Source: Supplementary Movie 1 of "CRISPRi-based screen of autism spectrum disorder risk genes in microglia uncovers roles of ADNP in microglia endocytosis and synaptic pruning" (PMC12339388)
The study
The authors knock down autism risk genes in human iPSC-derived microglia and measure activation state and phagocytosis. To measure uptake of synaptic material from live neurons, they coculture the microglia with iPSC-derived neurons (iNeurons, made by inducible NGN2) that carry a fluorescent synaptic label, and read the microglia by flow cytometry.

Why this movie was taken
It is part of characterising the label in the neurons. The iNeurons express synaptophysin, a presynaptic protein, fused to Gamillus, an acid-tolerant green fluorescent protein. No gene knockdown or drug is mentioned for this movie. It is a single grayscale panel, in which brighter means more Gamillus signal; 62 frames, 464 by 464 pixels. The frame interval, total duration, magnification and scale are not given, and no clock or scale bar is visible in the first and last frames. The caption gives only the movie number; the content is taken from the paper's text. No separate microglia channel is shown.

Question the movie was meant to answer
Where is the synaptophysin-Gamillus signal in living neurons, and how does it behave over time?

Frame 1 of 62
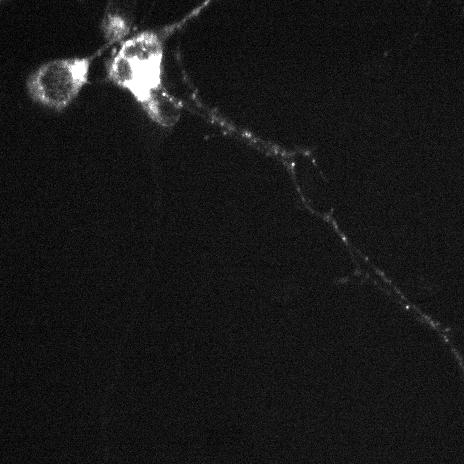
These iNeurons are making synaptophysin-Gamillus in their cell bodies and have already spread it along their neurites. Synaptophysin spans the membrane of synaptic vesicles. From other work, neurons synthesise it at the ER, sort it through the Golgi and load it into precursor vesicles, which kinesin-3 motors such as KIF1A haul along microtubules to presynaptic sites; dynein carries ageing or endocytosed material back. Gamillus tolerates acid, so the label should stay bright in acidic vesicles, endosomes and lysosomes, and later inside a microglial phagosome. The movie asks whether the tagged protein behaves like vesicle cargo.

In this frame a small cluster of somata holds most of the label. It surrounds dark nuclei, as expected for a membrane protein kept out of the nucleoplasm, and in the left-hand cell it concentrates on one side of the nucleus, at the base of a process, probably the Golgi and neighbouring secretory membranes. The central mass is saturated and may be several overlapping cells. Along the long, branching neurite or bundle, the label breaks into discrete puncta over a dim shaft. These could be travelling carriers, endosomes or lysosomes, or vesicle clusters parked at presynaptic sites; one frame cannot separate them, but their movement will help.

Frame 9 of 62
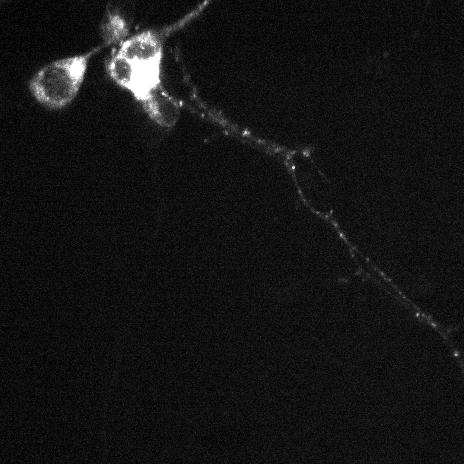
The neurites now show two kinds of label: puncta that hold their place and puncta that shift. Those beside the lowest soma, midway along the proximal bundle and at the fork stay close to their original positions, so they are probably parked organelles or vesicle clusters; staying put does not prove a synapse. Farther out, a bright punctum appears early near the distal end of the visible neurite and then stays there, while the bright spot just upstream steps slightly farther from the somata. Both changes come in the first few frames and are followed by rest, which fits stop-and-go microtubule transport. The newcomer may have come from a pair of puncta that disappear just upstream of it, but the sampling does not prove that link, and neither net direction nor speed can be set.

The left neuron keeps its teardrop outline, drawn out toward its process, and its presumed Golgi-rich label stays packed at that process base; a small corner beside it smooths away, which could be a minor membrane change or a focus shift. Label remains concentrated in the somata, with no obvious bulk export.

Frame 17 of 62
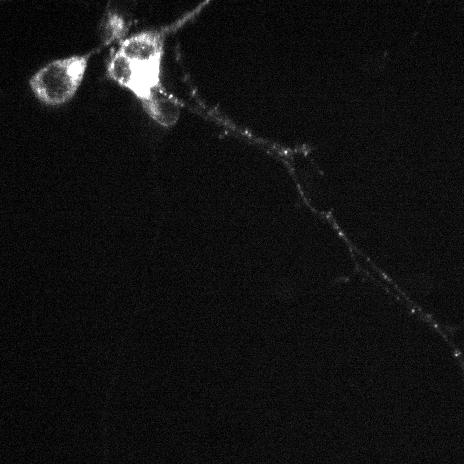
Label-carrying organelles now travel in opposite directions along the same branch. The bright punctum just beyond the fork climbs steadily into the branch point, then slows or pauses there; I had read it as parked. Over the same frames a fainter punctum farther along runs outward around the curve and stops at the next bend, beside a small side spur. If this neurite grows from the visible cell cluster, the first is retrograde, probably dynein pulling an endosome, autophagosome or vesicle carrier, and the second is anterograde, probably kinesin-driven. The neurite's cell of origin and microtubule polarity are not shown, however, and the branch may bundle several neurites. Both stops are plausible places to lose a track: in C. elegans axons, vesicle precursors mostly pause where microtubules end (PMC7873188).

The bright punctum midway along the bundle stays put for most of the interval, then resolves into two, so it held more than one organelle and one is now leaving. A faint punctum lying off the side of the bundle moves in until it nearly touches it. Beside the lowest soma, the puncta rearrange and come to sit closer to the cell body. Distal bright puncta barely move, so neighbouring organelles are controlled individually rather than carried by bulk flow or neurite drift.

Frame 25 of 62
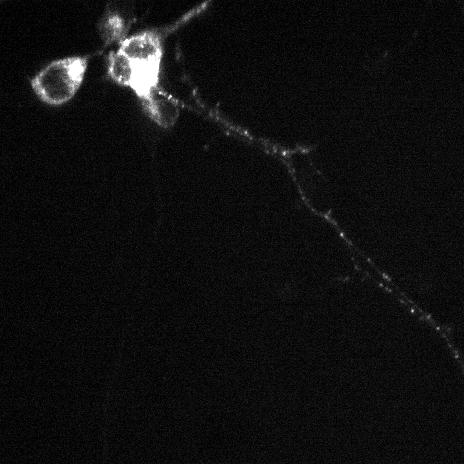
A fast carrier now passes straight through the fork while the organelle that climbed there stays stalled. It appears beside the stalled one around mid-interval, then runs outward in long hops, passing the bend and a parked shaft punctum, and enters one of the paired distal strands. It is probably the organelle that split from the bright bundle punctum and crept toward the fork early in the interval, though that link has a gap. Smaller puncta step outward along the same strand and then regroup. If the neurite comes from these cells, this is anterograde, kinesin-type traffic; in other iNeurons, synaptophysin carriers run fast and mostly anterograde (PMC10959120). Because another carrier gets through, the junction is open: the stalled organelle has probably lost its track, disengaged its motors or balanced opposing ones. Runs this fast last only a few frames, so the parked majority may be overcounted.

The remaining bundle punctum and the bright puncta farther out largely hold position. The faint punctum beside the proximal bundle moves away sideways, then slows. It probably rides in a thin side branch or filopodium too dim to see, though a released fragment is possible.

Label in the lowest soma still lies along one side of the nucleus, and the left neuron's nucleus stands out more clearly; organelle rearrangement or a focus shift could explain that.

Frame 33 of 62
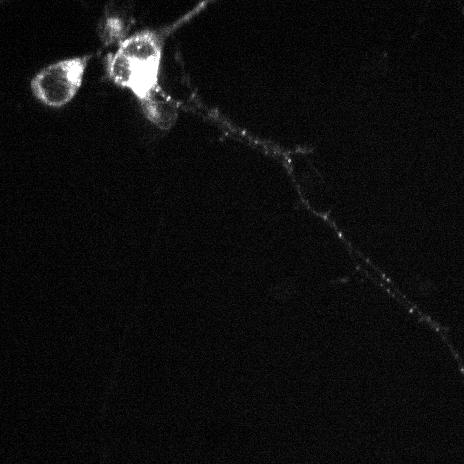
The organelle that had stalled at the branch point has apparently restarted in reverse. It slips a short way back down the branch it came from early in the interval, pauses, then makes another small step late on. Late in the interval the most distal bright punctum, long stationary, also jumps outward toward the edge of the field. If the neurite grows from these somata, both moves are anterograde, so kinesin probably took over from dynein or from a tether. A switch on one organelle fits opposing motors sharing a cargo, and means my earlier retrograde run does not by itself mark the fork punctum as degradative cargo.

The bright punctum midway along the bundle brightens as a faint neighbour joins it, then separates into two again, and one partner walks toward the fork while the other stays. This second departure suggests a stopping place where passing carriers pause beside a resident organelle, rather than one inert body.

The faint punctum beside the proximal bundle returns steadily until it nearly rejoins it. That favours a carrier in a dim side branch, or a mobile branch tip, over a released fragment.

Neighbouring bright puncta on the shaft beyond the fork stay put, so each organelle is still controlled separately. Beside the lowest soma, the crowded puncta spread apart, probably by short independent shifts.

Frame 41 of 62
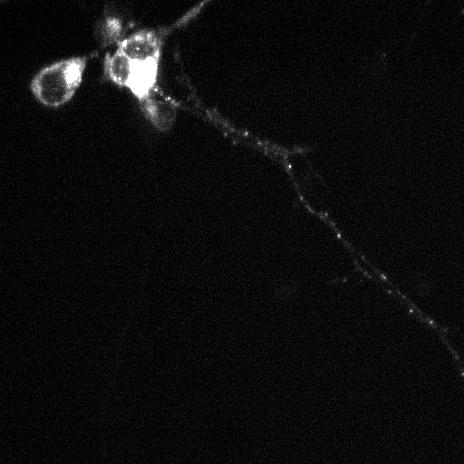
Neighbouring organelles along this neurite now move in opposite directions, as expected if each recruits its own motors. The punctum just below the fork sits still for half the interval, then steps farther out and pauses again, extending the reversal seen earlier. The organelle that left the midway bundle punctum walks a little farther toward the fork and then parks. Near the far end, a bright punctum that had been creeping outward turns and moves toward the somata in two small steps, while the outermost one shifts slightly the other way. If the neurite comes from these cells, kinesin probably drives the outward steps and dynein the inward ones. The distal bundle has at least two strands, however, so opposing traffic could also reflect separate neurites with different microtubule orientation.

A pair of puncta on the distal strands comes to look like one, through close approach or overlap; fusion cannot be shown. Another punctum becomes conspicuous between fork and mid-shaft, with no traceable origin. Two bright shaft puncta remain parked.

On the far side of the cluster, a broad labelled stretch slides along the outgoing process toward the somata, more like a moving swelling or packet of membrane than a single vesicle. In the central somata, label outlines the left nucleus more sharply, probably from a small shift of the cells or focus. The somatic pool shows no clear depletion, though its saturated core could hide one.

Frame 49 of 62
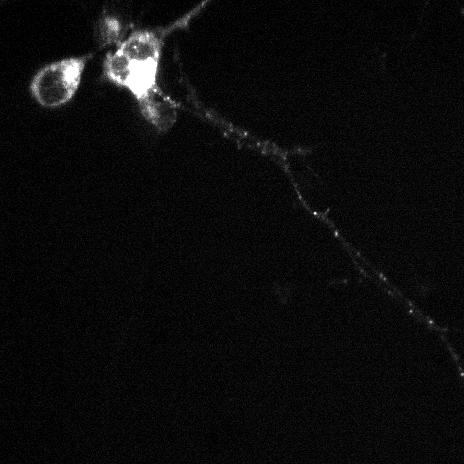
The organelle that reversed at the fork now makes a sustained run away from the somata. It advances slowly at first, speeds up around mid-interval, then slows near a small side spur at the next bend. If this neurite grows from these cells, the run is anterograde. One engaged kinesin team, perhaps KIF1A, with dynein held off, would explain such persistence after earlier stalls. The organelle could be a synaptic vesicle precursor or an endosome; direction alone cannot settle which. It appears to pass a dimmer, parked punctum without carrying it along, so the two are probably tethered or motored separately.

Farther out, the bright puncta mostly hold position. The distal pair that had looked like one separates again, so that was close approach rather than lasting fusion. The fork and upper shaft shift slightly sideways, probably because the neurite itself moves, so the small displacement of the parked mid-shaft punctum need not be transport.

On the process leaving the far side of the cluster, the labelled stretch that was sliding inward gathers into a compact swelling closer to the somata. Its continuous approach fits a moving varicosity or a packet of membrane cargo better than a swelling formed on the spot. The left nucleus of the cluster appears rounder; cell movement or focus could contribute.

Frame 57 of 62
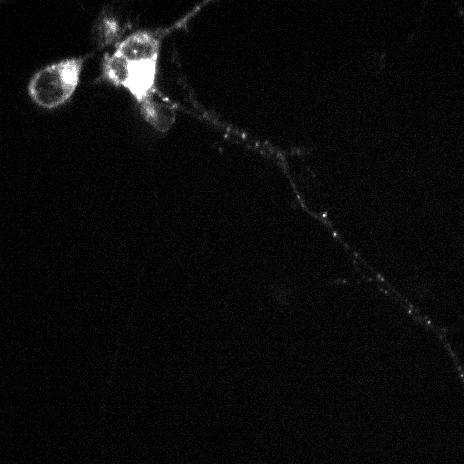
The organelle that ran outward from the fork now shows the same stop-and-go control. It waits at the bend for the first part of the interval, then steps farther out around mid-interval and settles where the small side spur stood. That spur is now hard to see, so it may have retracted, or the organelle may have entered its base. The bright puncta downstream barely shift.

The faint punctum, or another like it, again moves steadily away sideways from the proximal bundle. This repeat excursion supports shuttling in a dim side branch or a mobile branch tip. Beside the lowest soma, puncta crowd into a brighter, elongated spot, probably through close approach; fusion is not resolvable.

The central cluster puts out a faint, short protrusion toward the left neuron, perhaps an actin-driven filopodium, though focus could reveal an existing one. The swelling on the far process narrows but keeps most of its label and edges a little closer to the cluster, while another bright spot follows it inward. That favours material or varicosities travelling along the process toward the somata over a passing focus change; whether membrane cargo or the process itself moves is not shown.

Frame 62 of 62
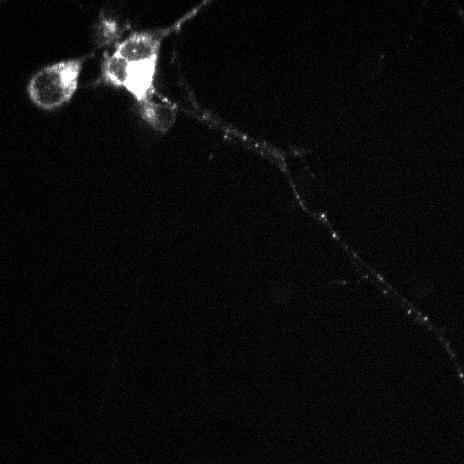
The neurites end the movie with most labelled organelles parked and a few still moving. The organelle that ran out from the fork stays docked beyond the bend. Near the far end, one punctum creeps slightly toward the somata while its closest upstream neighbour holds still, which again argues for separate control rather than neurite drift. The faint punctum beside the proximal bundle continues steadily away, extending its second excursion; a dim side branch or mobile tip remains the best guess.

The central cluster's thin protrusion now reaches farther toward the left neuron. Its persistence makes real extension more likely than a focus flicker, though contact cannot be shown.

Overall, synaptophysin-Gamillus fills a persistent somatic membrane pool and marks discrete neurite organelles that pause, reverse and run independently. This is the behaviour expected of motor-driven vesicle cargo. Without postsynaptic or lysosomal markers, parked puncta cannot be called synapses, and the movie tests neither acid tolerance nor microglial uptake.

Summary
INeurons make synaptophysin-Gamillus in the soma and distribute it along neurites as membrane cargo. Throughout frames 1–62, label surrounds the nuclei, gathers in a presumed Golgi-rich pool at the left neuron's process base, and dots the neurites; elapsed time is unknown. The clearest mobile organelle climbs into the fork by frame 14, stalls there until about frame 25, and slips back by frame 33. It then runs outward, reaching the next bend by frame 49 and settling just beyond it by frame 56. Faster carriers run outward past it: one in frames 11–16 while it climbs, and one through the fork in frames 21–25 while it is stalled. A bright bundle punctum twice gives off a partner that heads toward the fork (about frames 17 and 31). A distal punctum creeps outward until about frame 33, then inward to frame 62, while mid-shaft puncta stay nearly fixed apart from slight neurite drift. On the far process, a labelled swelling slides toward the cluster from about frame 33 and persists near it. From other work, kinesins and dynein drive such traffic and tethers hold docked vesicles; neither is labelled here. The left neuron keeps its teardrop shape. The central cluster's thin protrusion becomes visible by about frame 55 and reaches farther toward the left neuron by frame 62.

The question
The movie answers this partly. It clearly shows where the signal is: a bright perinuclear somatic pool, dim neurite shafts and discrete neurite puncta (frames 1, 17 and 62). It also shows that puncta behave individually: one climbs, reverses and then runs outward (frames 9–56), others rush past it (frames 11–16 and 21–25), others stay parked, and another turns inward (frames 33–62). That suits motor-driven vesicle cargo and argues against bulk flow. It does not show whether parked puncta are synapses, or separate precursors from endosomes or lysosomes. The fastest carriers cover long stretches between single frames, so the sampling favours slow and parked ones. Without a scale or frame interval, speeds are unknown. Acid tolerance and microglial uptake are not tested.

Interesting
1. One organelle stalls at the fork while another passes straight through it (frames 21–25), and the stalled one later reverses and runs outward. The fork is therefore open, and the stall belongs to the organelle, its motors or its own track. The movements are fairly certain; the mechanism is a guess from few organelles. Elsewhere, vesicle precursors pause at microtubule ends (PMC7873188). Fast kymographs of many branches, with microtubule polarity marked by EB3 comets and KIF1A or dynein inhibited, would test it.

2. Some puncta hold position from frame 1 to 62, and the one midway along the bundle also sheds and gains partners (frames 17, 27 and 31). They could be nascent presynaptic sites, reserve vesicle clusters that exchange carriers, or stationary lysosomes. I am confident they persist and fairly confident of the exchange, but not of their identity; overlap of separate neurites in the bundle could mimic it. Bassoon, PSD-95 and LAMP1 labelling, plus a vesicle-release reporter, would separate these.

3. Faint label appears in fine lateral structures: a punctum makes repeated excursions beside the proximal bundle (in by frame 17, out by 25, back by 33, out again by 62), and the central cluster's protrusion reaches toward the left neuron. Synaptophysin may enter exploratory processes, though a free fragment or focus change remains possible. Confidence is low to moderate. A membrane or actin label in fast z-stacks would show whether each structure is continuous with a cell.

